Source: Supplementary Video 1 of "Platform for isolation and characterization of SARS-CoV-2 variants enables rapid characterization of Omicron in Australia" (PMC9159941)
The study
The authors isolate live SARS-CoV-2 from diagnostic nasopharyngeal swabs in cultured cells, and test the isolates for infectivity and for neutralization by antibodies. They use HAT-24, a clone of the human HEK293T line made by lentiviral transduction to express the viral receptor ACE2 and the protease TMPRSS2.

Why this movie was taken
It is part of the basic description of the HAT-24 line, following a live culture after SARS-CoV-2 infection. The variant and virus dose are not stated, and there is no uninfected panel. It is a single field in transmitted white light, with no fluorescent marker, so grey levels only show cell shape and texture. Deltavision Elite microscope, ×20 objective (0.6 NA), 37 °C, humidified 5% CO2. One frame every 3 min for 20 h (401 frames); the elapsed time is printed at the bottom left. Scale bar 25 µm, lower left. The black strip on the left is outside the image.

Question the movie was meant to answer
Does the appearance of the cells change over 20 h of infection, and if so, how and when?

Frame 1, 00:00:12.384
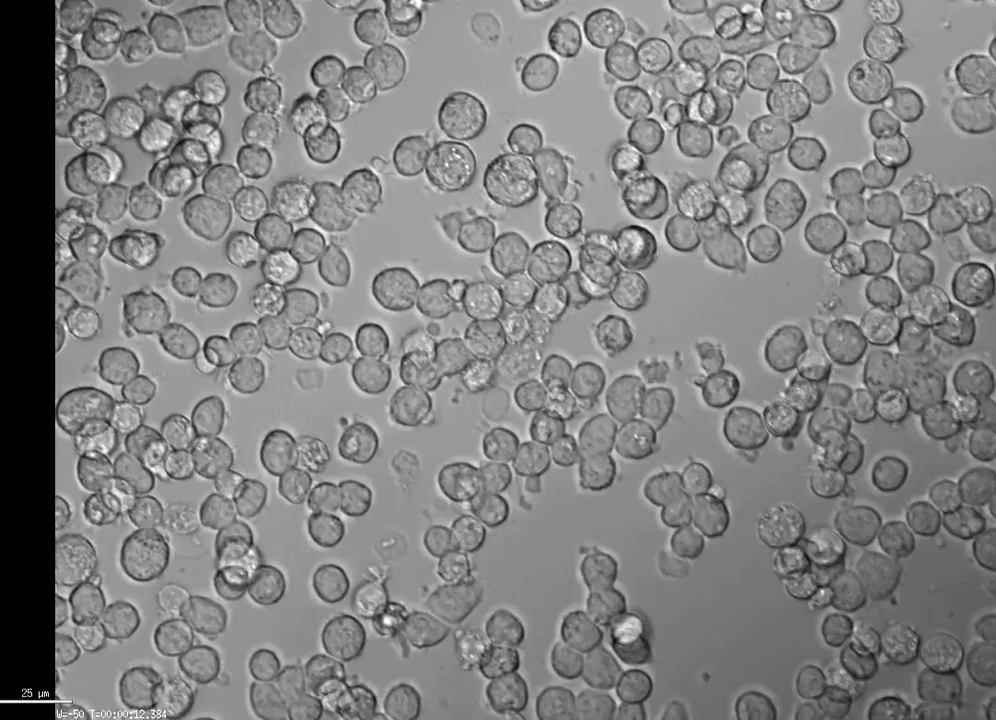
HAT-24 cells are human HEK293T cells engineered to carry the two host proteins SARS-CoV-2 uses to enter at the cell surface. ACE2 binds the viral spike, and TMPRSS2 cleaves the bound spike so that it can fuse the viral envelope with the plasma membrane. In other work, infected cells then make new spike, some of which reaches their own surface. There it can engage ACE2 on a touching neighbour and merge the two cells, building multinucleate syncytia. Because every cell here should carry both receptor and protease, contact between cells matters as much as free virus. The movie asks whether fusion, rounding, swelling or lysis appears over 20 h, and when.

At 12 s the cells are still mostly separate: nearly all are round, with sharp individual outlines, gathered in chains and small clumps where some lie on top of others. So few are flattened that they were probably seeded recently and have not yet spread; HEK293T cells also adhere weakly. A minority are larger or coarsely granular, and pale ghosts and fragments suggest some cells were already dying, which cannot be blamed on the virus this early. I see no clear syncytium, though the crowded clumps could hide small ones. The touching cells provide ready routes for later fusion.

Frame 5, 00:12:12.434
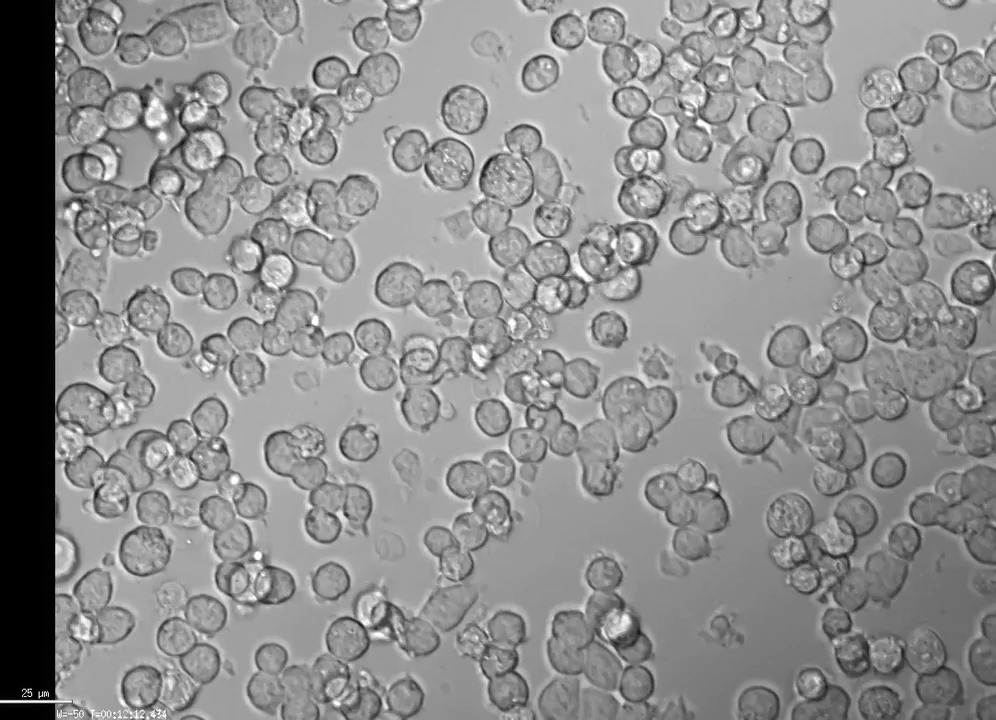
Over these 12 minutes the HAT-24 cells mainly rearrange and pull on their contacts. Most remain round and separately outlined, but neighbours shift together, and a few put out ragged edges or fine processes, as weakly attached cells do when they probe for a grip. Knobbly, changing margins on several cells suggest blebbing, and a few cells in the piles turn coarse and irregular, so they are probably stressed or dying.

Some touching cells now have indistinct shared borders, most noticeably in a broad, flat patch within the crowded group on the right. Spreading, overlap or early fusion could each produce this, and single nuclei cannot be followed well enough to decide. Entry and production of new spike normally take hours, so fusion this early would need infection before filming or spike carried in by virus particles. I would treat these patches as candidates and watch whether they absorb neighbours.

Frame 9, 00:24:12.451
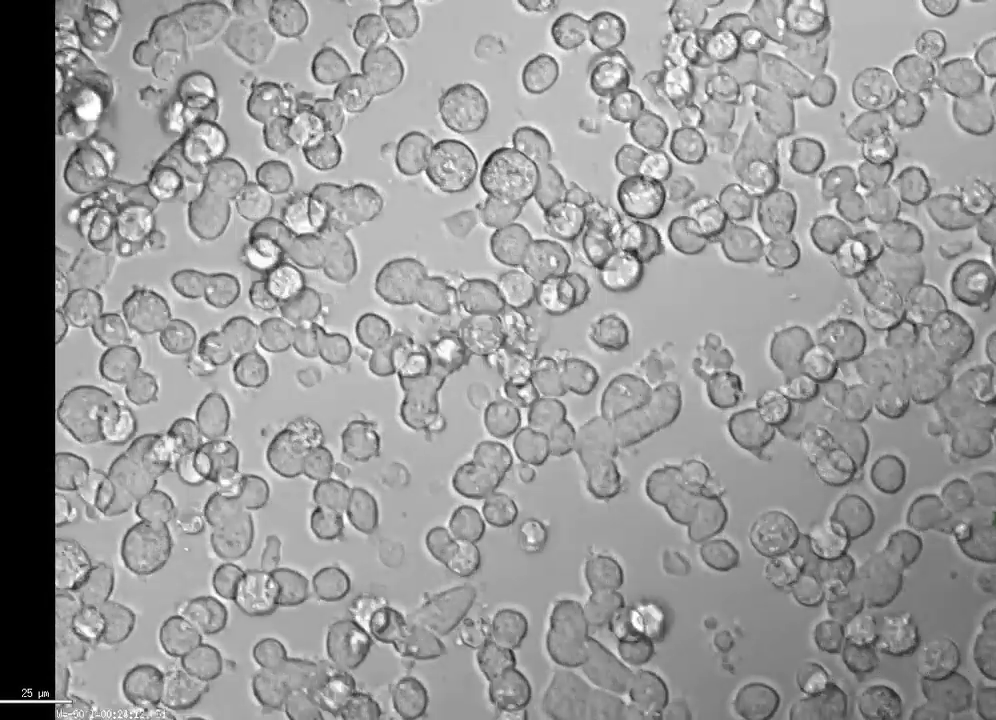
HAT-24 cells are now settling onto the dish and tightening their contacts, so many touching neighbours press together and their shared borders grow faint. Several pairs that had a clear dividing line 12 minutes ago now share one peanut-shaped outline, among them a pair in the upper left and another in a short chain just below it. Near the centre right, a cluster of separately rounded cells presses into a broad, branched body, but a curved border still separates one cell from the elongated part beside it. As a loosely attached cell flattens, its refractile rim weakens, and adhesion widens its contact with a neighbour and smooths the notch between them. Borders can therefore fade without any membrane joining.

Spike binding ACE2 across the contact could produce the same outline, but no nuclei or cytoplasmic mixing can be followed, and making new spike normally takes hours. Adhesion and overlap are the simpler explanation for so many changes at once. Many isolated cells stay round and little changed, as expected where there is no neighbour to press against and attachment is slower.

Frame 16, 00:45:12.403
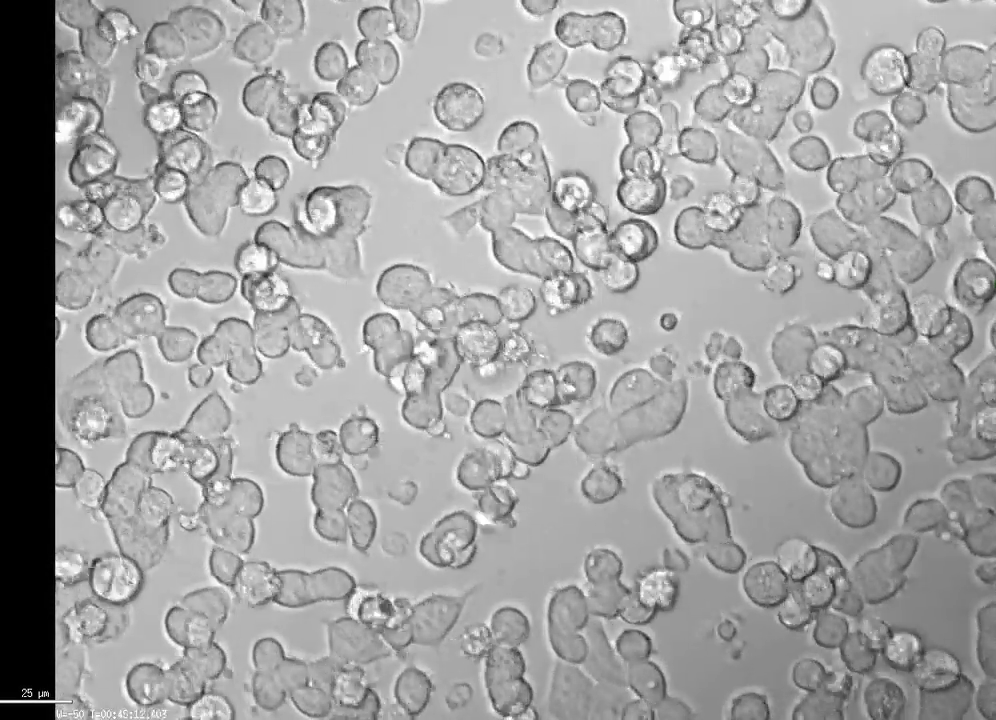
HAT-24 cells are spreading under and against one another, so pairs of pressed cells now look like larger bodies. A row of separate cells on the left becomes a lobed mass with few visible borders. Right of centre, the crowded group forms a broad sheet with a scalloped edge, the scallops still matching single cells. In the upper middle, a large, round granular cell flattens among its neighbours and loses its round outline. Integrin adhesion and actin-driven spreading would do all this within tens of minutes: cells thin, overlap, and their edges lose contrast.

The branched body near the centre becomes a wide oval but keeps a clear internal contour, and the round cell that formed its lower arm comes away with its own outline. That separation is what adhering cells do; two cells sharing one membrane could not part so easily. The upper-left peanut pair likewise keeps its waist. Angular, flattened edges elsewhere confirm that spreading is under way, while several isolated cells remain round. Early fusion at one or two contacts cannot be excluded without nuclei or an uninfected control, but nothing here requires it.

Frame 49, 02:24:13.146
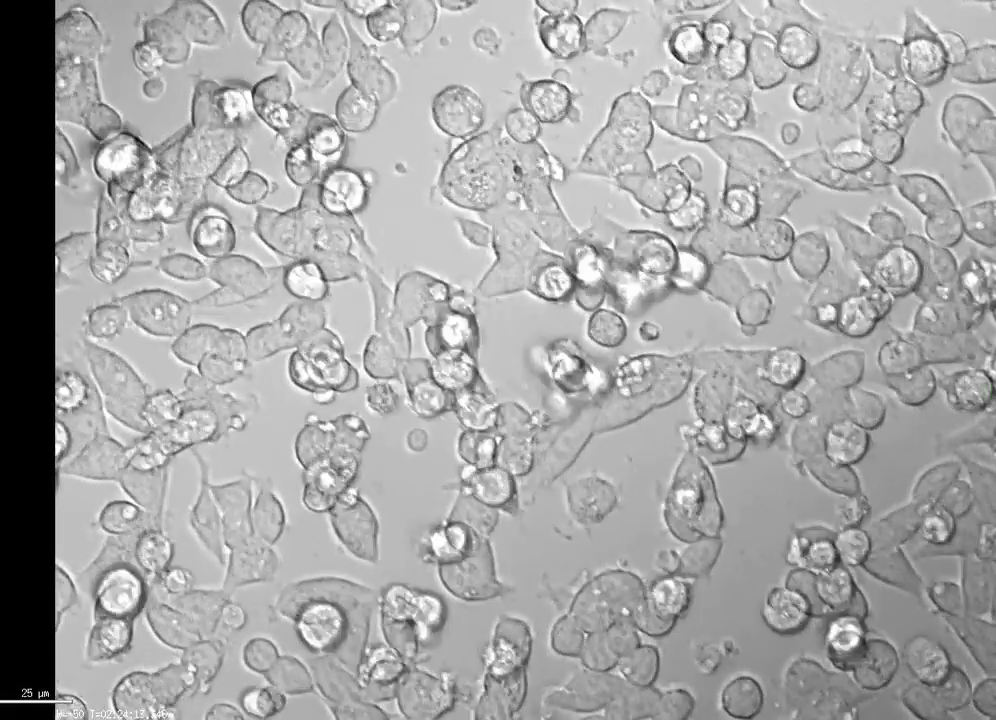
HAT-24 cells are now mainly attaching and spreading. Many that were round have become flat, angular or spindle-shaped with tapering processes, as expected when integrin adhesions form and actin pushes and pulls the edge outward. The large oval body near the centre stretches gradually into a long, tapered shape, so it is gripping the dish rather than rounding up.

Cells that had looked joined are parting. The upper-left peanut pair has drawn out into two tapered bodies, and the broad sheet right of centre has loosened into pieces with distinct borders, so both were adhering or overlapping cells.

A better candidate for fusion lies in the upper middle, where a touching pair loses its dividing line and becomes part of a broad, granular body. Fusion could explain it, but spreading over a neighbour could too. Bright round cells persist on the clumps, either loosely attached, dividing or stressed. I see no widespread lysis, so a clear viral effect is not yet established.

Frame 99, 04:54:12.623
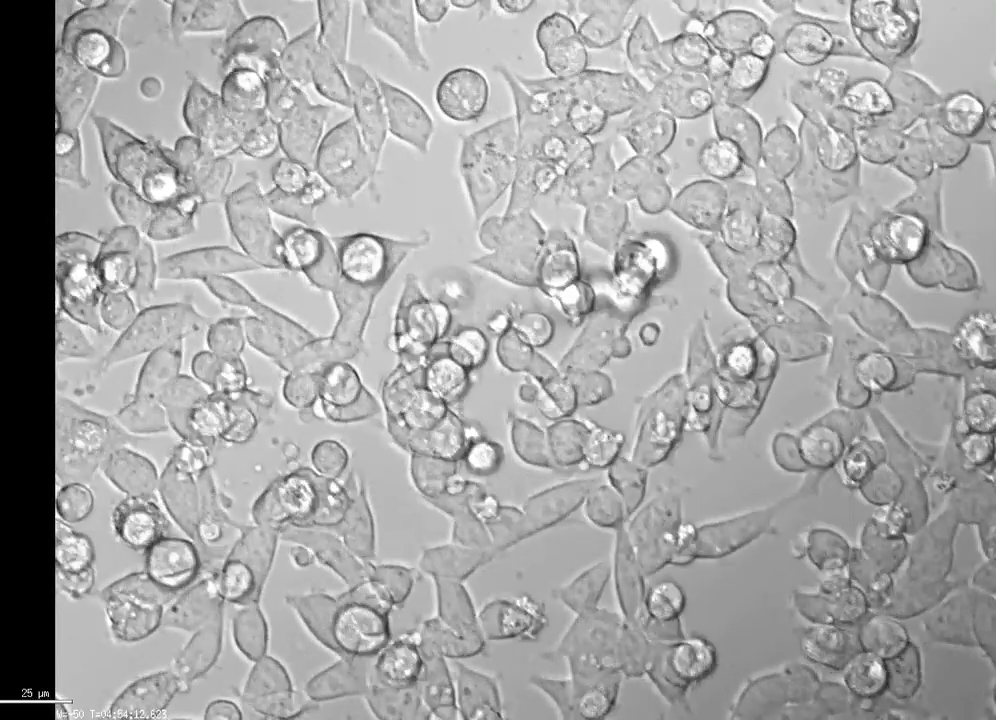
HAT-24 cells keep crawling and spreading, and the culture is becoming a loose network of flat, angular and spindle-shaped cells linked end to end. Actin-driven protrusion and changing adhesions explain this, and they also work in reverse: in the clump left of centre, flat, pointed cells spread beneath round ones, then within the last hour or so draw back into a compact chain in which several individual borders remain visible.

The fusion candidate in the upper middle has not visibly grown. Its granular part stays flat and angular, with borders now separating it from neighbours, so overlap during spreading explains my earlier reading better than a stable, expanding syncytium.

A few round cells carry a straight internal bar for a time, possibly a metaphase plate, though an overlapping edge could look similar. Scattered cells have a knobbly, blebbing fringe, suggesting apoptosis or stress, but most look intact. Entry and viral replication could be under way without altering shape, so I see no clear cytopathic effect by almost 5 h.

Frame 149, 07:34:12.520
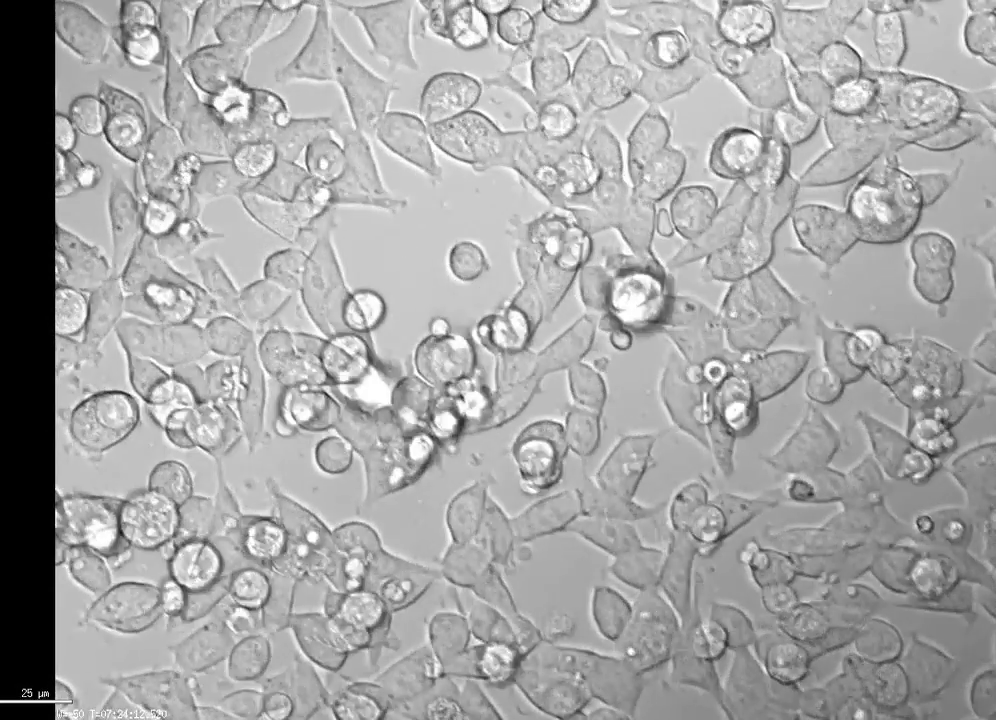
HAT-24 cells keep remodelling their contacts, but a few unusually large bodies now deserve following as possible syncytia. Right of the upper middle, a bright round body has grown noticeably larger than an ordinary round cell since about 06:20 and contains a curved internal line. Farther right, where a round cell sat over flat neighbours, a broad granular body rounds up over the last 45 minutes or so and stands larger still. Spike made after entry could plausibly be reaching the surface by this time and drive such fusion. However, overlapping cells, mitotic enlargement or swelling could look alike, and nuclei cannot be counted.

The clump left of centre does the opposite: it breaks apart and regroups as a loose chain of separate round cells and one flat, pointed cell, so adhesion rather than stable fusion held it together. Nearby, a round cell becomes cupped by a neighbour, through overlap or perhaps engulfment.

One round cell in the lower left shows a straight internal bar repeatedly throughout these two and a half hours without dividing. If the bar is a metaphase plate, its mitosis is stalled; infection, or the imaging light, could do that. Most of the network stays spread and intact, without widespread lysis at about 7.4 h.

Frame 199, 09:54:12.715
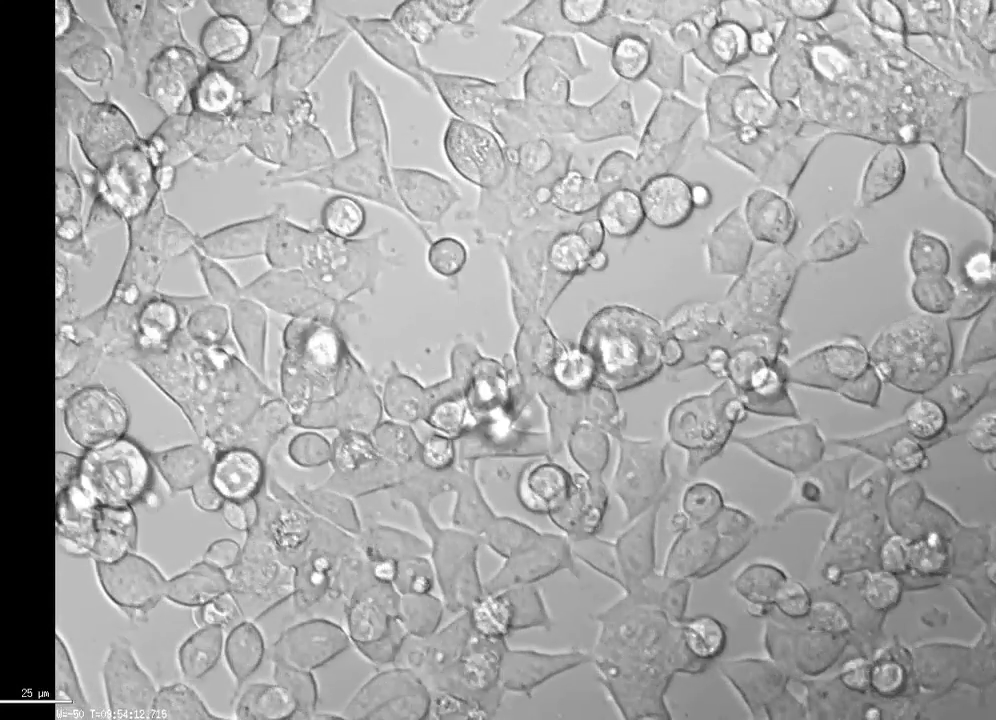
HAT-24 cells are now probably forming true syncytia, the strongest sign so far of a viral effect. The large round body on the right flattens among its neighbours within about an hour, and by about 08:40 the border between it and the granular body above disappears. The result widens into a granular sheet several times the area of an ordinary flat cell, with few internal borders and a taut, concave free edge, as expected if merged cells share one cortex pulling between distant adhesions. The other enlarged body, nearer the centre, grows to about twice an ordinary round cell's diameter by about 09:00 and then settles into a granular oval, more than swelling or mitosis of one cell readily explains. The timing fits newly made spike reaching the surface and engaging ACE2 on touching cells, though overlap cannot be fully excluded without seeing nuclei.

Left of centre, a knot of round, granular cells flattens late in the interval into a broad, speckled sheet, probably another syncytium. The specks may be vacuoles or remodelled membranes. Away from the clusters, a lone round cell and an isolated two-lobed pair change little, consistent with contact-dependent spread. Most cells remain intact.

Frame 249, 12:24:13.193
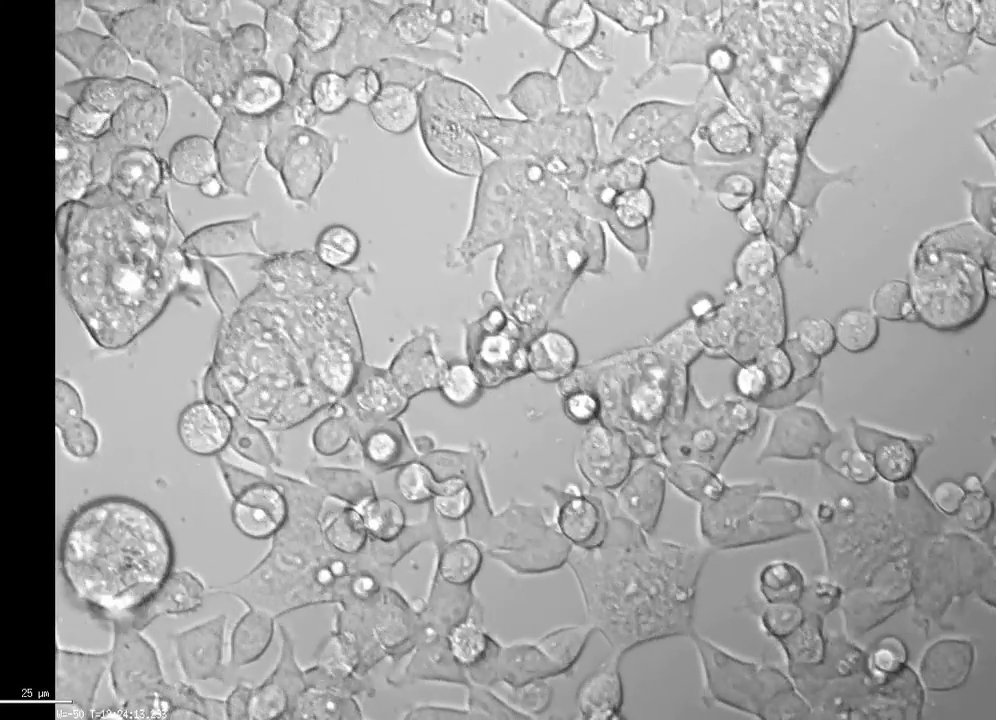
HAT-24 syncytia are now growing by fusing with one another as well as with single cells, which makes a viral effect much more convincing. The speckled sheet left of centre first rounds up over about an hour. Within about 40 minutes of meeting the granular sheet beside it, the two are one large oval, and the internal border still visible just after contact has faded by 12.4 h. Spike and ACE2 on both bodies would explain such quick merging, though nuclei remain uncountable.

At the left edge, a clump of round cells loses its lobes and becomes one smooth sphere about two and a half times the diameter of an ordinary round cell. Fusion followed by cortical actomyosin tension fits better than overlap or swelling of one cell. Above it, another granular mass thickens into a large, sharply edged body. Bare gaps widen as these bodies contract and pull on neighbours, drawing some cells into strings.

Their coarse texture probably reflects vacuoles and crowded organelles. Their outlines stay sharp, so I see no clear lysis, and smaller separate cells persist. Several round cells carry a straight bar, two of them for two hours or more, so some mitoses may be stalled rather than brief.

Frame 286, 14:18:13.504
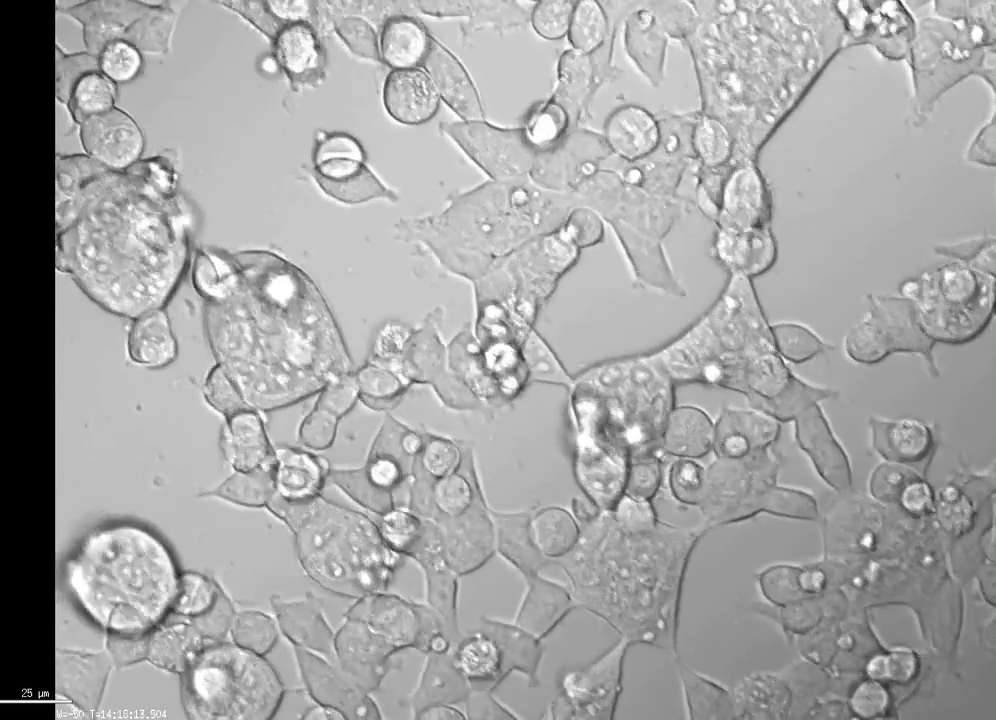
HAT-24 syncytia are now mostly contracting and thickening, with less new merging than before. Left of centre, the large oval loses its angular edge late in the interval and becomes smoother and taller, so actomyosin tension probably outweighs its adhesions. A ring inside it lasts about 50 minutes and then fades; it could be a vacuole or an overlying or absorbed cell. Just below, a thin, flat speckled sheet draws in during the last half hour or so into a compact, sharply bordered body, probably another syncytium.

This rounding is reversible: the large body at the right edge becomes a smooth sphere, then flattens again. The chain of round cells between it and the central mass breaks, and its cells flatten together against the sphere, so pulling widens the gaps as well as fusion.

Beside the oval, a round cell that had carried a straight bar becomes two small bodies, so at least one such cell completes division. Another develops a knobbly fringe, suggesting blebbing. The sphere at the lower left stays sharply outlined, so a large syncytium can survive for hours without visible lysis.

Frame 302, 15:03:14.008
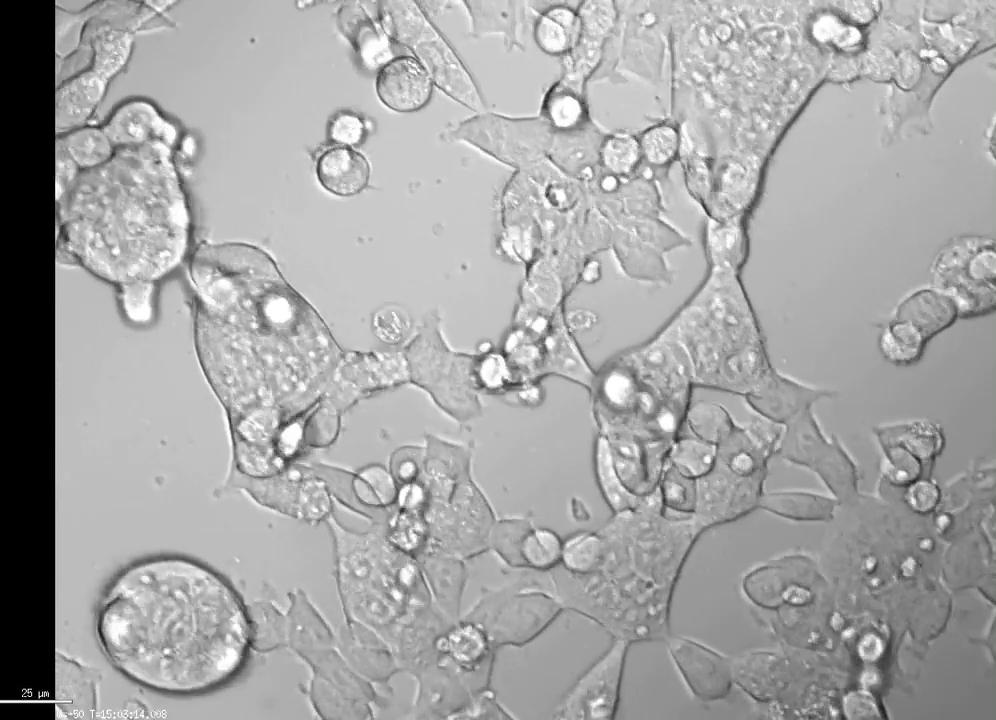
HAT-24 syncytia are merging with each other again, and the lower-left sphere gives the clearest sequence yet. It first takes in a small touching cell: the dividing line goes within minutes, leaving a bump that smooths out over roughly 20 minutes. It then meets a large granular neighbour, and within about nine minutes of their still being two lobes, they are one smooth oval. The oval covers about four-fifths of their combined area, close to what two rounded volumes should show when they join into one taller body, which favours fusion over swelling or overlap. Spike and ACE2 across the contact would open the pores; cortical tension probably then pulls the joined surface round. Its edge remains sharp, so merging has not caused visible lysis.

The large oval left of centre turns angular again as round cells gather against its lower end, some still outlined, so their fusion is uncertain. Near the centre, a round cell narrows into a dumbbell and becomes two within about six minutes, probably dividing, so some unfused cells still cycle. Bright, knobbly cells persist, suggesting scattered stress or death.

